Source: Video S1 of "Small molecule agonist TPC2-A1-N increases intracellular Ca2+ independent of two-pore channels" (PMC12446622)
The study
The authors apply TPC2-A1-N, a membrane-permeable compound described as an activator of the endo-lysosomal channel TPC2 and a mimic of the messenger NAADP, to cultured wild-type cells and cells lacking two-pore channels, and measure calcium and sodium.

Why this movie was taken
It follows calcium inside the endoplasmic reticulum (ER) of a live mouse embryonic fibroblast transiently transfected with ER-GCaMP6-210 (white), a sensor in the ER lumen that is brighter when luminal calcium is higher. The genotype is not given in the caption: wild type or TPC1/2 double knockout (wild type is likely but unsure). Single panel, Airyscan confocal, 37 °C, buffer with 2 mM calcium. Stated protocol: untreated 0–2 min, 0.2% DMSO (solvent control) from 2:30, 20 µM TPC2-A1-N from 5:00, 2.5 µM ionomycin (a calcium ionophore, presumably the label "Ionophore") from 10:00. One image every 30 s; printed clock (min:s) runs 0:00 to 11:30. Scale bar 5 µm.

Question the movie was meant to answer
Does the ER sensor signal, in brightness or distribution, change during each treatment, and if so when and how?

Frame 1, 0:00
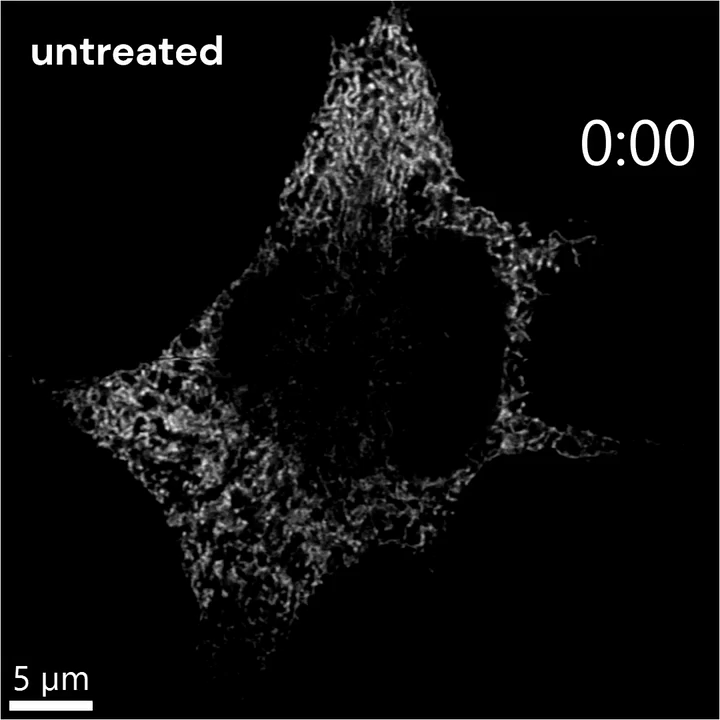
This fibroblast's ER is a continuous membrane network that serves as its main calcium store. SERCA pumps load the lumen to hundreds of micromolar, against a steady leak, and IP3 receptors (in some cells also ryanodine receptors) release calcium on demand. TPC2 sits elsewhere, in endosomes and lysosomes. The experiment therefore asks whether opening it with an NAADP mimic also draws down the ER, for instance if lysosomal calcium triggers ER release or lysosomes refill from the ER. Solvent comes before the drug as a control, and ionomycin last. With 2 mM calcium outside, that ionophore could either drain the ER or carry calcium into it, so it mainly tests whether the sensor can still respond.

At rest, the store appears filled enough for ER-GCaMP6-210 to shine throughout the network, although one frame of a single-wavelength sensor gives no absolute calcium level. The ER is intact: fine tubules, many roughly aligned along the upper arm, probably following microtubules, join a tangled mesh in the lower-left lobe and reach as single strands into the thin protrusions. The dark centre, crossed by only sparse, faint tubules, is probably where the nucleus displaces the ER from the optical section, not a calcium-depleted area. Likewise, brighter regions may simply hold more ER or sensor, so each region is best compared with itself over time.

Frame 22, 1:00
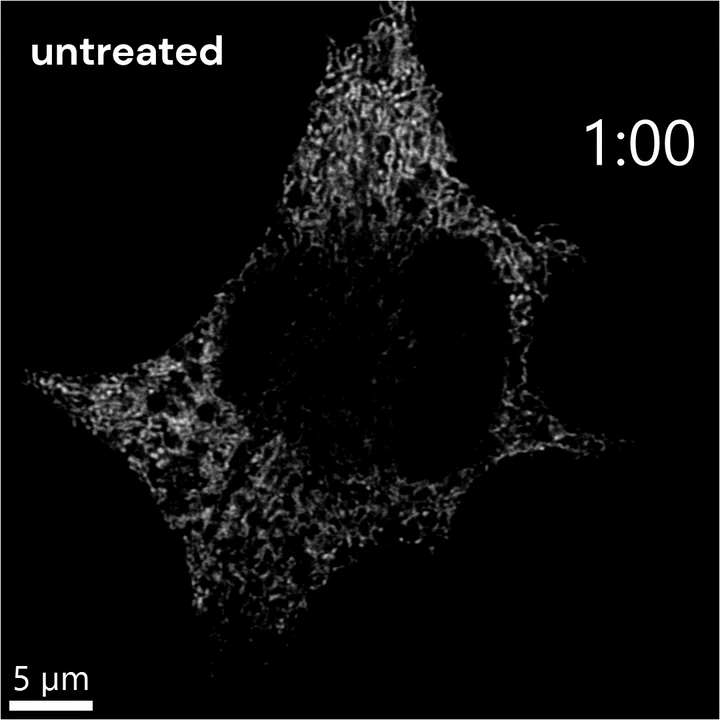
The unstimulated store keeps its whole network lit while its membranes keep moving. ER-GCaMP6-210 dims a little in every region rather than in one place, by about a tenth in the upper arm and a seventh in the lower-left lobe. Most of the loss comes in the first 30 seconds. A slow, shared fall of this size fits bleaching or a slight focus shift better than a release event, although a small net leak would look similar. Steady luminal calcium would need SERCA uptake to balance the passive leak, and neither flux is seen directly.

The ER itself remodels within a minute. In the upper-right protrusion, the long branched strand gives way to shorter, looped tubules, while ER at the left tip becomes denser. Very faint ER spots also trail well beyond the lower-right protrusion at 0:00 and 0:30, so a thin cell process probably extends there. Rounded gaps in the left lobe change position and shape, perhaps where unlabelled organelles push the mesh aside. In other cells, motors and growing microtubule ends pull ER tubules and atlastins fuse them, which probably explains this turnover. Because tubules move this much without treatment, a later local brightness change alone would not prove calcium release; a sustained change across the network would be stronger evidence.

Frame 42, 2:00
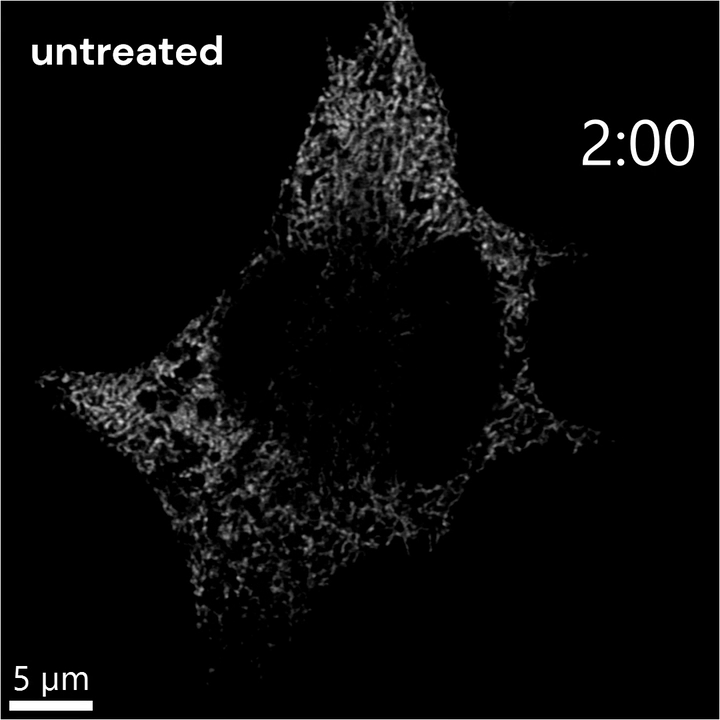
The resting ER still shows no sign of a calcium release event as the untreated period ends. ER-GCaMP6-210 lights the network in every region, but the upper arm and lower lobe have become modestly dimmer since 1:00. The decline is gradual, with no sudden drop or travelling front, so bleaching or slow focus drift is likelier than store emptying, although a small net leak cannot be excluded. Any later response must therefore be judged against this downward drift.

Tubule turnover continues. In the upper-right protrusion, the branched, looped ER simplifies to a closed loop by 1:30 and then to a thin strand, while ER withdraws slightly from the left tip. Two rounded gaps in the left lobe, each over 1 µm across, persist with little movement as the mesh around them rearranges. They probably mark large unlabelled organelles, perhaps swollen endolysosomes or lipid droplets, but nothing here identifies them as the TPC2 compartment.

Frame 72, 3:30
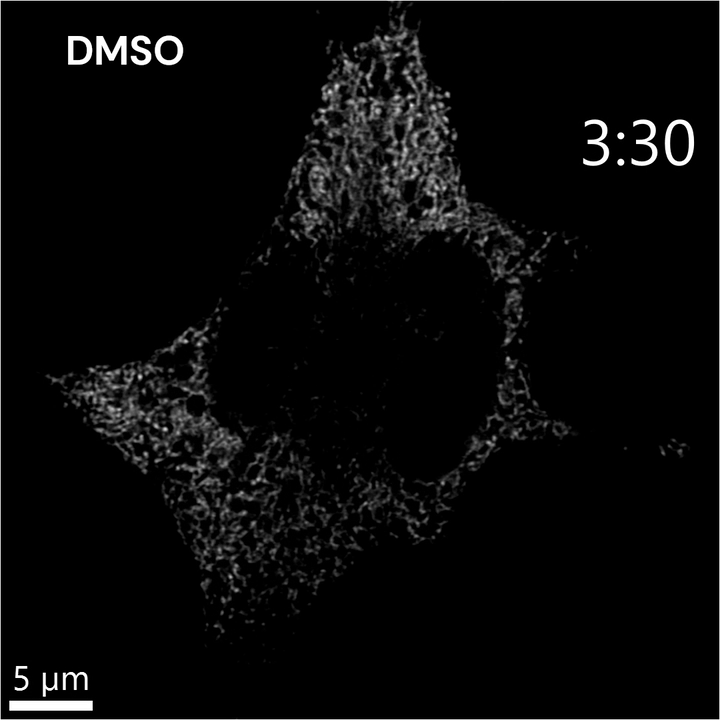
The ER store shows no abrupt response to solvent. After DMSO arrives at 2:30, ER-GCaMP6-210 lights the same regions, with no sudden loss, no spreading front and no region emptying on its own. Brightness holds level at 2:30, then resumes its earlier fall: by 3:30 the lobe is about a sixth dimmer than at 2:00 and the arm slightly dimmer. This pace is close to that before treatment, so it more likely continues the same drift than marks release. The store is probably still filled, and this falling line is the baseline for TPC2-A1-N.

Membrane remodelling carries on through the solvent change. In the upper-right protrusion, the thin ER strand becomes a wide loop of two long tubules by 3:00, then breaks into short pieces by 3:30. A small ER patch brightens at 3:00 well beyond the lower-right protrusion, where only faint spots lay at 0:00–0:30, and persists with a single spot midway back to the cell. ER has therefore probably moved further into an existing thin process, joined by tubules too faint or out of focus to see, although a true fragment is possible. At the top of the upper arm, the mesh opens into larger gaps, which is more consistent with rearrangement than calcium loss because the tubules there stay bright.

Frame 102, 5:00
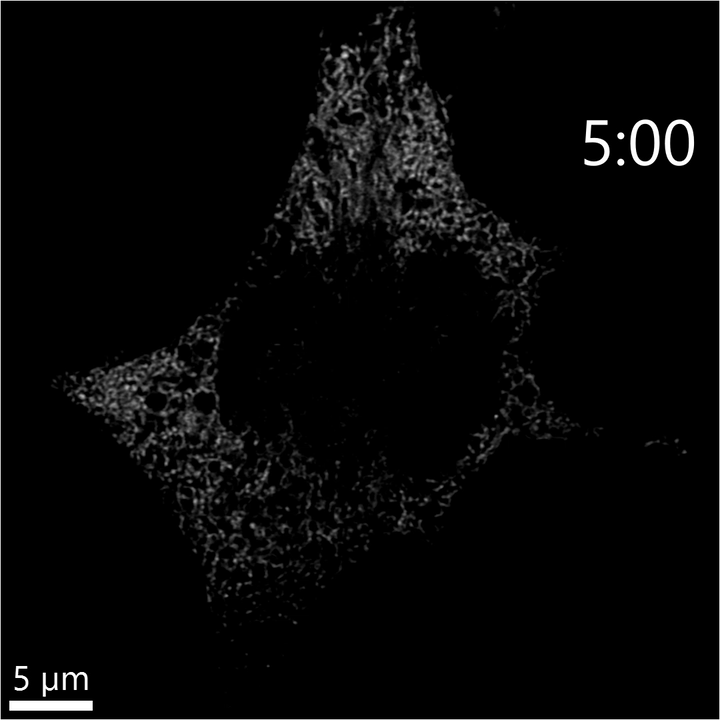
The ER store shows no abrupt solvent-triggered release through the end of the DMSO period, but the slow dimming has added up. By 5:00 ER-GCaMP6-210 has fallen to roughly two-thirds of its starting level in the arm and under half in the lobe and right rim. The loss comes in small steps at every time point, without a jump at solvent. Bleaching probably explains much of it, since other cells recorded in the same way (Supporting Videos S2–S4) lose about 35–40% over the same five minutes. A display floor that hides faint tubules exaggerates the loss where ER is sparse. This frame precedes any drug label, so it is the starting point for the drug response.

Membrane rearrangement continues. Along the right side of the nucleus, the ER strip thins into sparse, branched tubules by 5:00. A gap of about 0.4–0.7 µm seen there at 2:30 and 3:30 closes at 4:00 and reopens by 4:30, so it is a recurring break rather than lasting fragmentation. In the arm, ER draws apart along a dark lane down its middle from 4:00. The corner beside the upper-right protrusion opens into polygons with three-way junctions as ER withdraws from that protrusion. Faint spots at 4:30 partly bridge the way to the distant ER patch, supporting a thin, connected process over a true fragment.

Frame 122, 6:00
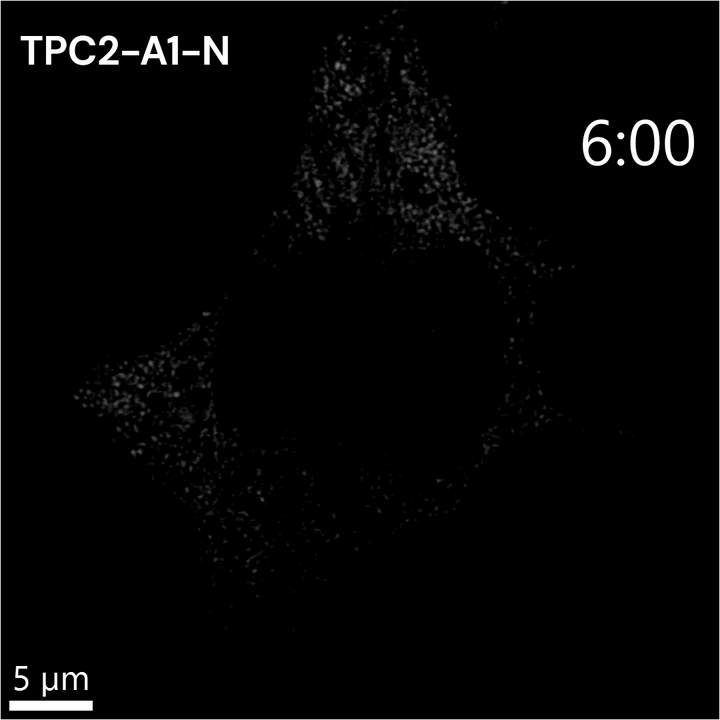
The ER store now appears to lose calcium after TPC2-A1-N arrives, and its tubules change form at the same time. ER-GCaMP6-210 drops by about a quarter by 5:30, against under a tenth per 30 s before, and by 6:00 has lost about 70% in the arm and over 80% in the lobe and rim. No front is resolved at 30 s sampling, and the larger loss where ER was already dim may partly be faint signal dropping out of view. Such a cell-wide fall suggests release or leak outpacing SERCA uptake. In HEK-293 cells, 20 µM of this compound also lowered ER calcium, reaching the level set by SERCA inhibition within 4 min [PMC13462750]. A drug effect on luminal pH or a focus shift could contribute here, since GCaMP is pH-sensitive.

Tubules beside the upper-right corner already break into short rods and beads at 5:30, while the arm's mesh is still largely connected; by 6:00 separate dots about 0.3 µm wide prevail throughout. Beading while the signal is still fairly bright favours a real shape change. Raised cytosolic calcium fragments ER in other cells [PMC2668765], although dim links may simply have fallen below detection. The visible ER also recedes by about 0.7 µm from the left tip, perhaps partly by dimming.

The route is unresolved: lysosomal calcium could trigger ER release, or the compound could act on the ER or SERCA independently of TPC2. With the genotype unknown, this cell cannot decide.

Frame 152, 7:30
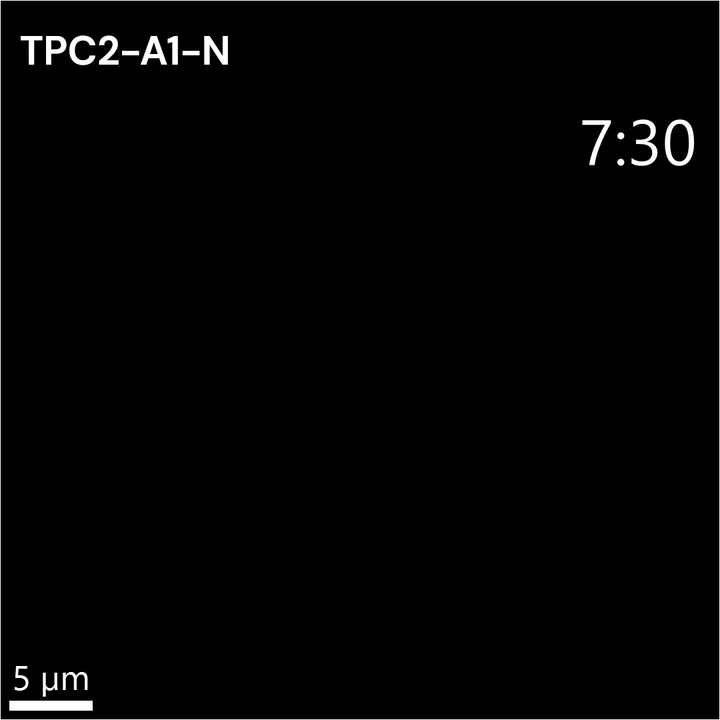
The ER appears to empty of calcium until the sensor can no longer report it, and it does not refill. By 6:30 ER-GCaMP6-210 leaves only faint specks in the upper arm and left lobe, and by 7:00 nothing is visible. These last specks lie where signal was strongest before, so they probably reflect more ER or sensor rather than stores that empty later. Darkness does not mean zero calcium, because this low-affinity sensor dims steeply well above zero and the display may hide the remainder.

With 2 mM calcium outside, store-operated entry and SERCA would normally help refill the lumen. Staying dark through 7:30 therefore suggests a persistent leak, blocked SERCA or failed calcium entry rather than one brief release pulse. Failed entry is a real candidate: in five other cell lines this compound suppressed the store-operated entry that an empty ER should open, through inactivation of STIM1 [PMC13462750]. Entry is not measured here. Failed entry would explain the lack of refilling but not the initial fall, which still needs release, leak or blocked uptake. Focus loss, luminal acidification or sensor escape remain possible, and the fate of the beaded tubules can no longer be followed.

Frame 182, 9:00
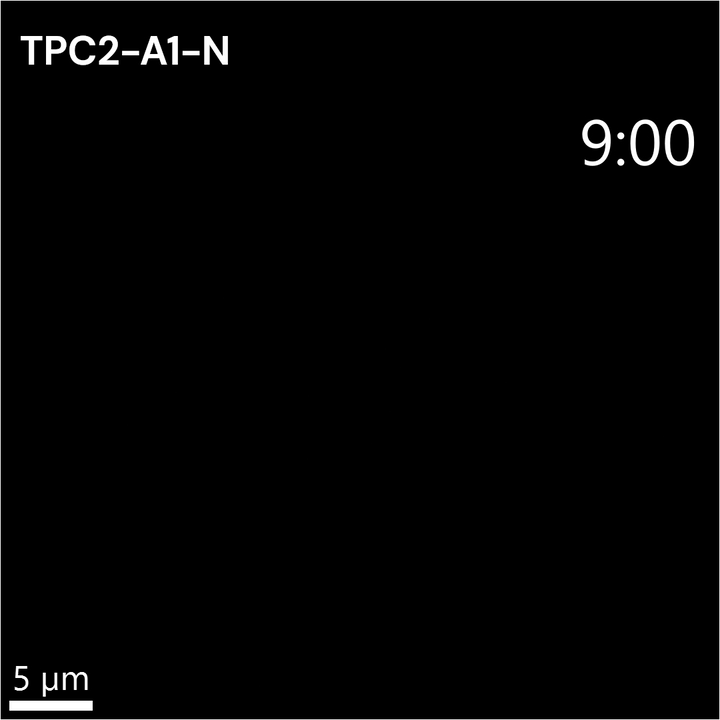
The ER store shows no detectable recovery: ER-GCaMP6-210 stays dark throughout the cell from 7:30 to 9:00, so the blackout that began at 7:00 has now lasted two minutes. In many cells, a brief IP3-receptor release is followed by SERCA refilling within minutes. The absence of even patchy recovery, with calcium in the medium and the compound presumably still present, therefore weighs further towards a sustained leak, blocked uptake or suppressed calcium entry, though a slow refill below the sensor's visible range would look the same.

The darkness also cannot separate an empty lumen from lost focus, quenched or escaped sensor, or a damaged cell. Ionomycin at 10:00 is only a partial test. If signal returned as calcium entered from outside, functional sensor would be shown to remain; continued darkness would fit an already empty store but would not prove it, because no further fall can be displayed.

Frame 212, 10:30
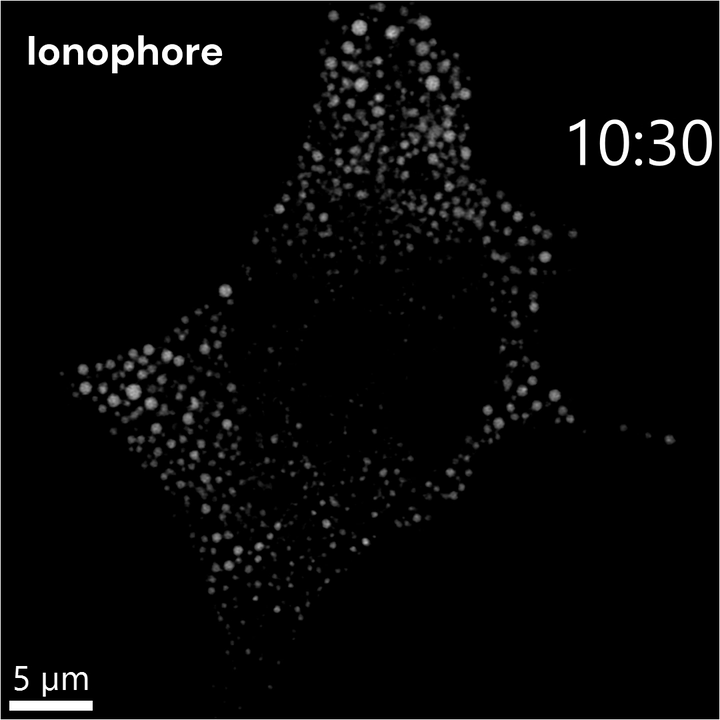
The ER lumen appears to regain calcium after ionomycin, but in separate round vesicles rather than a tubular network. ER-GCaMP6-210 stays dark until 10:00, when a few very faint specks show in the lower lobe; by 10:30 it lights about 600 bodies throughout the arm, lobe and rim, and the cell regains some 80% of its signal just before the drug. Ionomycin probably carries calcium from the 2 mM medium across plasma and ER membranes, perhaps with SERCA helping, so here it reports refilling. The jump within one 30 s interval fits a newly opened route better than slow recovery.

Functional sensor survived inside membranes, so its destruction, wholesale escape or simple focus loss now explains the blackout poorly; low luminal calcium explains it better. Acidification is not excluded, because ionomycin exchanges calcium for protons.

The vesicles keep the cell's former outline, including a few along the process to the distant ER patch. Their largest members reach about 0.9 µm, against 0.6 µm for the dots at 6:00, so ER fragments have probably swollen or fused, either unseen in the dark or after ionophore. Beading at 5:30–6:00 suggests that fragmentation began before ionophore, and ionomycin may have added to it, as it can in neurons [PMC2668765]. Vesiculation is not a necessary outcome: another cell under the same treatments (Supporting Video S2) goes dark and returns as a tubular mesh. Hidden thin links between vesicles remain possible.

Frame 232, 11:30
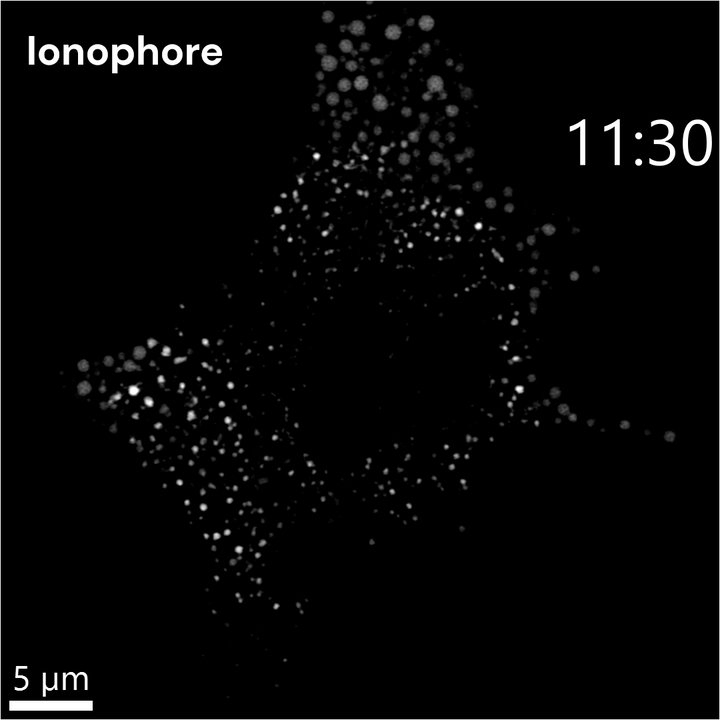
The fragmented ER splits into two vesicle populations as its signal starts to fall again. By 11:00, vesicles in the left lobe and lower rim are smaller and brighter; by 11:30 this change has reached the base of the arm and the right rim, where diameters shrink by about a quarter. The outer arm, left tip and right-hand processes instead keep large, dim vesicles. Several of the largest swell by roughly a tenth, while others dim without growing or vanish, so the arm holds about a fifth fewer. Across the cell, ER-GCaMP6-210 signal drops by about 28% from 10:30 to 11:30.

Volume change explains part of this. Swelling by a tenth would dilute trapped sensor by about a quarter, near the dimming of the growing vesicles, with fusion possibly reducing their number. Shrinkage should concentrate sensor, but those vesicles brighten less than their lost volume predicts, so loss of sensor, luminal calcium or pH, or bleaching, probably contributes. Brightness therefore no longer tracks calcium alone. Calcium overload disturbing ion and water balance is a plausible cause, possibly on the way to cell damage.

Vesicles also disappear along the lower edge of the cell, perhaps through retraction, rupture or movement out of focus. A short rod and a branching row of dots beside the nucleus hint at remaining or re-forming tubules, but no continuous network returns. The ER thus ends visibly refilled yet structurally disrupted; the role of TPC2 stays unresolved.

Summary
The fibroblast's ER stores calcium by balancing SERCA uptake against passive leak, while its tubules constantly remodel. From 0:00 to 5:00, through rest and DMSO, ER-GCaMP6-210 lit a continuous network that rearranged and dimmed in small steps, to about two-thirds of its start in the arm and under half in the lobe. Bleaching probably explains much of this, because other cells recorded in the same way (Supporting Videos S2–S4) dim by 35–40%; focus drift or a small net leak could add.

After TPC2-A1-N, the ER lost about a quarter of its signal and began to bead by 5:30, lost 70–80% by 6:00 and was undetectable from 7:00 until faint specks at 10:00. Luminal calcium probably fell because release or leak outpaced uptake, and it did not visibly recover despite 2 mM calcium outside.

After ionomycin, signal returned by 10:30 in about 600 separate vesicles, so functional sensor had survived inside membranes. Ionomycin probably let calcium in from the medium. By 11:30, vesicles near the nucleus and in the left lobe were small and bright, those in the outer arm, left tip and right-hand processes mostly large and dim, and total signal was falling again. The ER had regained signal but not its continuous network.

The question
The movie answers this clearly for the signal in this cell, but only partly for its cause. Untreated (0:00–2:00) and DMSO (2:30–4:30) periods show slow dimming and tubule turnover, with no abrupt response. TPC2-A1-N brings dimming and the first beading at 5:30, a steep cell-wide fall by 6:00 and darkness from 7:00. Ionophore restores signal by 10:30, but as vesicles, which diverge in size and brightness by 11:30. Low luminal calcium is the likeliest reason for the darkness, though pH could contribute. Videos S2–S4 also dim faster after the compound, two of them far more slowly than this cell, so the direction repeats while the speed varies. Without known genotypes or a DMSO-only recording, the movie cannot show whether TPC2 is required.

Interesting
1. Parts of the ER bead at 5:30 while still fairly bright. High cytosolic calcium, or the compound itself, may fragment it before the store is empty. Beading is not needed for signal loss, since the ER in S2 and S4 stays tubular as it dims. I am fairly confident of the shape change but less sure that the lumen separates. A calcium-insensitive ER marker with luminal photobleaching, with and without cytosolic BAPTA, would test both, and knockout cells would test TPC2 dependence.

2. The store stays dark for three minutes, then brightens after ionomycin. This suggests blocked SERCA, a sustained leak or failed calcium entry. The compound suppresses store-operated entry in five other cell lines [PMC13462750], which could explain the failed refilling, though not the first fall. The persistence is clear, the mechanism a guess. SERCA assays, an entry assay, compound washout, a ratiometric ER calcium sensor and a luminal pH sensor could separate these.

3. Late vesicles are large and dim mostly in the outer arm and processes, but shrink and brighten nearer the nucleus, a change that spreads from the left lobe to the arm's base. Swelling may dilute the sensor, with fusion adding to size. Shrinking vesicles brighten less than their lost volume predicts, so falling calcium, sensor loss, pH or bleaching probably adds. The pattern is clear, its cause uncertain. Three-dimensional imaging with an inert luminal marker, changed osmolarity and ionomycin alone would test this.

